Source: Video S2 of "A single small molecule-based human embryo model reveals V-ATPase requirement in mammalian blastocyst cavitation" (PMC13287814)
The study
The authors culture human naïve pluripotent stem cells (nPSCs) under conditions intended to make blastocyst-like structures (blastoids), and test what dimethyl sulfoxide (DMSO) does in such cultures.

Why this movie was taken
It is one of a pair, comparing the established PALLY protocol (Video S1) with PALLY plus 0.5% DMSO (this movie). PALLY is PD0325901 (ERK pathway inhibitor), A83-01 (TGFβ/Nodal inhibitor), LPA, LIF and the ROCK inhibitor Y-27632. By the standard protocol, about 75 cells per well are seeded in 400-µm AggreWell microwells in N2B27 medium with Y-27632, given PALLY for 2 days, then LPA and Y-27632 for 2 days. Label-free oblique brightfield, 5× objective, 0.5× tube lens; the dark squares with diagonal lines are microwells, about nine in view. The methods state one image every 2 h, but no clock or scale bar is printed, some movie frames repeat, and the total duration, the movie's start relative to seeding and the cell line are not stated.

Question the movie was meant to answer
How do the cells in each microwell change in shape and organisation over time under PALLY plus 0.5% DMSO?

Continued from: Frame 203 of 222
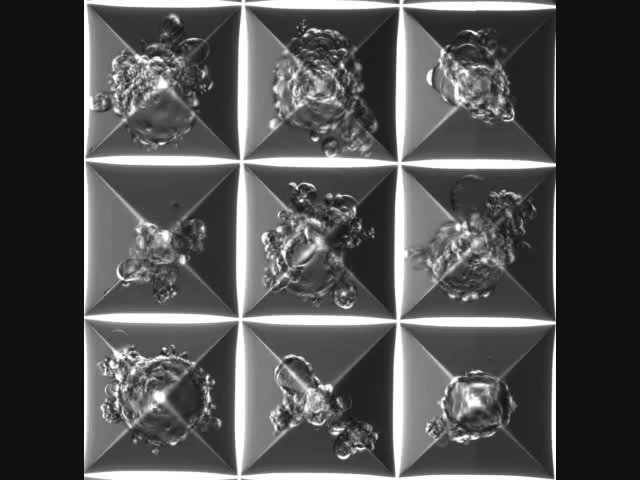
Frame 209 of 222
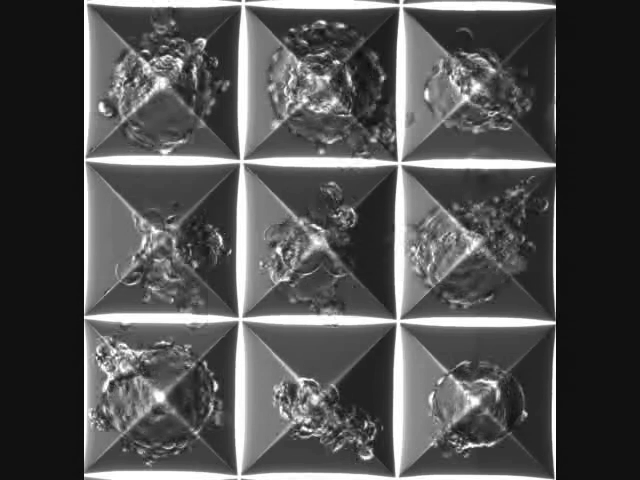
Fluid accumulation is now enlarging several cysts, while weaker vesicles collapse or move out of view. The bottom-right cyst widens in two steps, from about 175 to 235 µm if wells are 400 µm wide, and its wall stays round and continuous. If it is roughly spherical, its volume has grown about 2.5-fold, too fast for proliferation alone to be likely; ion pumping behind tight junctions, with water following and stretching the wall, fits better. The bottom-left cyst also expands, to about 270 µm, and the top-middle aggregate's beaded rim widens to almost 300 µm around translucent space and a textured middle. The middle-right cyst grows to about 240 µm and clears, so the well's ridges show through it, with grainy cells pushed to one side.

The central aggregate still carries rounded, thin-edged domes in the first step but loses them in the second, leaving separate clusters and scalloped, membrane-like arcs; leakage or rupture is likely, though rotation is possible. The bottom-middle vesicle again gives way to a knobbly chain. The faint middle-right arc is gone, so it offers no support for a lasting vesicle. Textured patches within the cysts could be inner clusters or overlying wall cells.

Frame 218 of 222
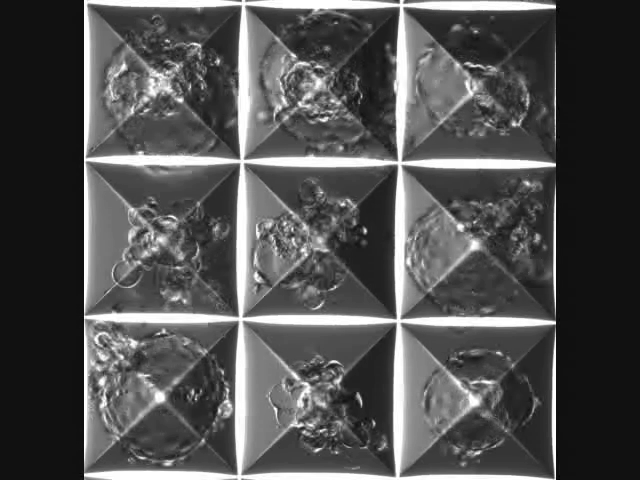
Cavity expansion is now the dominant process, and it extends to aggregates that cohered poorly earlier. In two steps, the bottom-right cyst widens from roughly 235 to 285 µm and the bottom-left one from about 270 to 325 µm (if wells are 400 µm wide). The bottom-left rim becomes thinner and less beaded, as expected if fluid pressure stretches and flattens its wall cells while their junctions hold.

The middle-right cyst keeps growing, to nearly 300 µm, and its wall becomes smoother and more translucent, with grainy material pushed to one side. The cells that sealed therefore hold their fluid although many neighbours stay outside. The top-right aggregate inflates a pale dome beside a compact, textured cluster. That arrangement resembles a blastocyst's cavity and inner cell mass, but the cluster could lie outside the wall, and its identity is unmarked.

The middle-left, central and bottom-middle aggregates instead carry several small, thin-walled vesicles, consistent with separate local seals that have not merged into one cavity.

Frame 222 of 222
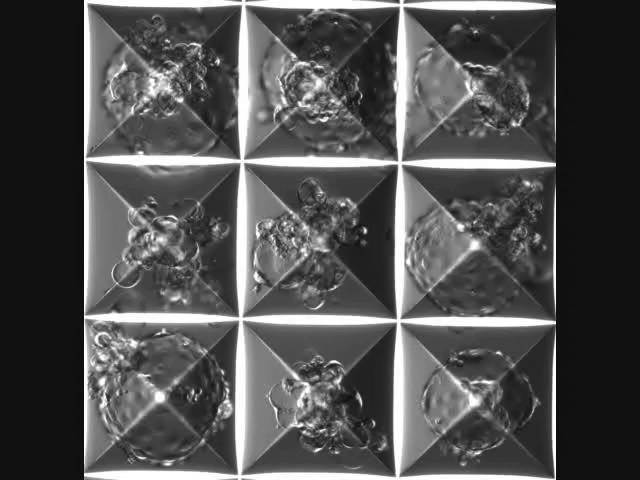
The aggregates do not visibly change over this last stretch. The images probably repeat, so this says nothing about whether the cysts are still inflating. Cleaner compression in the final frame only sharpens existing tissue.

That detail makes the endpoint easier to judge. The top-left and top-middle aggregates each lie within a broad, faint, rounded outline, roughly 300 µm across if wells are 400 µm wide, with textured cells over the middle. Both are probably large cysts with walls partly out of focus, giving about six of nine wells a dominant cavity. The middle-left, central and bottom-middle aggregates keep several small, thin-walled vesicles, as expected if cells sealed in separate groups.

Early compactness predicted this only partly: the compact bottom-left and bottom-right cores formed clear cysts, but the bottom-middle one stayed fragmented, while the loose middle-right one formed a cyst. Lasting seals around a shared cavity probably mattered more. The top-right and top-middle clusters could be inner cell masses, but lineage is unmarked. DMSO's effect cannot be read here: the file supplied as the PALLY-only comparison (Video S1) shows these same cells in these same wells, so an independent control is needed.

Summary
Human naïve stem cells must first adhere, then form a sealed epithelium that pumps ions inward so that water follows and inflates a cavity. No clock is printed; the 222 frames hold 47 distinct images, which at the stated 2 h interval would span about 92 h, close to the four-day protocol. Separate round cells gathered into ragged, cohesive aggregates by about frame 30. Through frame 108 they rounded up, loosened and rolled without lasting compaction, and blur before frame 103 makes smooth outlines unreliable; Y-27632 probably contributed by limiting cortical tension. The field shifts near frames 60, 103 and 142, as if the plate was handled, but aggregates rearranged about as much between some images without large shifts. Possible vesicles appeared from frame 136. At frame 170 (nominally about 72 h) a clear vesicle bulged from the bottom-middle aggregate and the bottom-left one became a translucent, rim-bounded body. By frame 190, in sharper focus, cysts were evident in several wells. The bottom-right cyst then widened from about 140 to 285 µm by frame 218, assuming 400-µm wells, probably through fluid uptake with some proliferation. By frame 222 about six of nine wells probably held a dominant cyst, while three aggregates kept several small vesicles.

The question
The movie partly answers the question. Loose cells (frame 1) became cohesive but lobed aggregates (frames 30-88), which stayed irregular while local vesicles appeared (frames 136-166). An enclosed cyst appeared first in the bottom-left well (frames 170-184), and large cysts then expanded unevenly (frames 190-222). The bottom-left, bottom-right and middle-right wells show this most clearly; the top-left and top-middle cysts are less certain because their walls are faint. Internal organisation is not resolved: inner clusters cannot be separated from overlying or external cells, and lineage is unmarked. DMSO's effect cannot be judged. The file supplied as Video S1, labelled PALLY alone, shows the same nine wells and the same cells image for image as this one. The two files therefore offer no comparison, and which condition this footage records cannot be confirmed from the movies; a separate PALLY-only recording is needed.

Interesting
First, early compactness only partly predicted the outcome. The compact bottom-left and bottom-right cores formed clear cysts, but the bottom-middle one ended with several vesicles, whereas the loose middle-right aggregate formed one large cyst from a subset of its cells. A shared, durable seal may matter more than early rounding. Confidence is low to moderate, given nine wells; tracking many wells and staining ZO-1 and E-cadherin over time would test it.

Second, the bottom-middle vesicle repeatedly appeared and vanished (frames 161-209), possibly through cycles of sealing and leakage. In pig embryos, Y-27632 makes trophectoderm tight junctions leakier [PMC4830244], so the ROCK inhibitor could contribute. Confidence is low, because rotation could hide the vesicle; frequent 3D imaging with a fluorescent dextran in the medium would distinguish these.

Third, the bottom-left cyst reached about 325 µm, beyond the 150-250 µm used to define PALLY blastoids in earlier work [PMC8791832], with no clear inner cluster, while grainy cells remained outside. Outward fluid-driven growth may have outpaced incorporation of epiblast-like cells, or the cyst may be mostly trophectoderm-like. The size is fairly secure if wells are 400 µm, but the missing cluster is uncertain. GATA3, NANOG and SOX17 staining with cleaved caspase-3, imaged in 3D, would identify the wall, any inner cells and the excluded material.

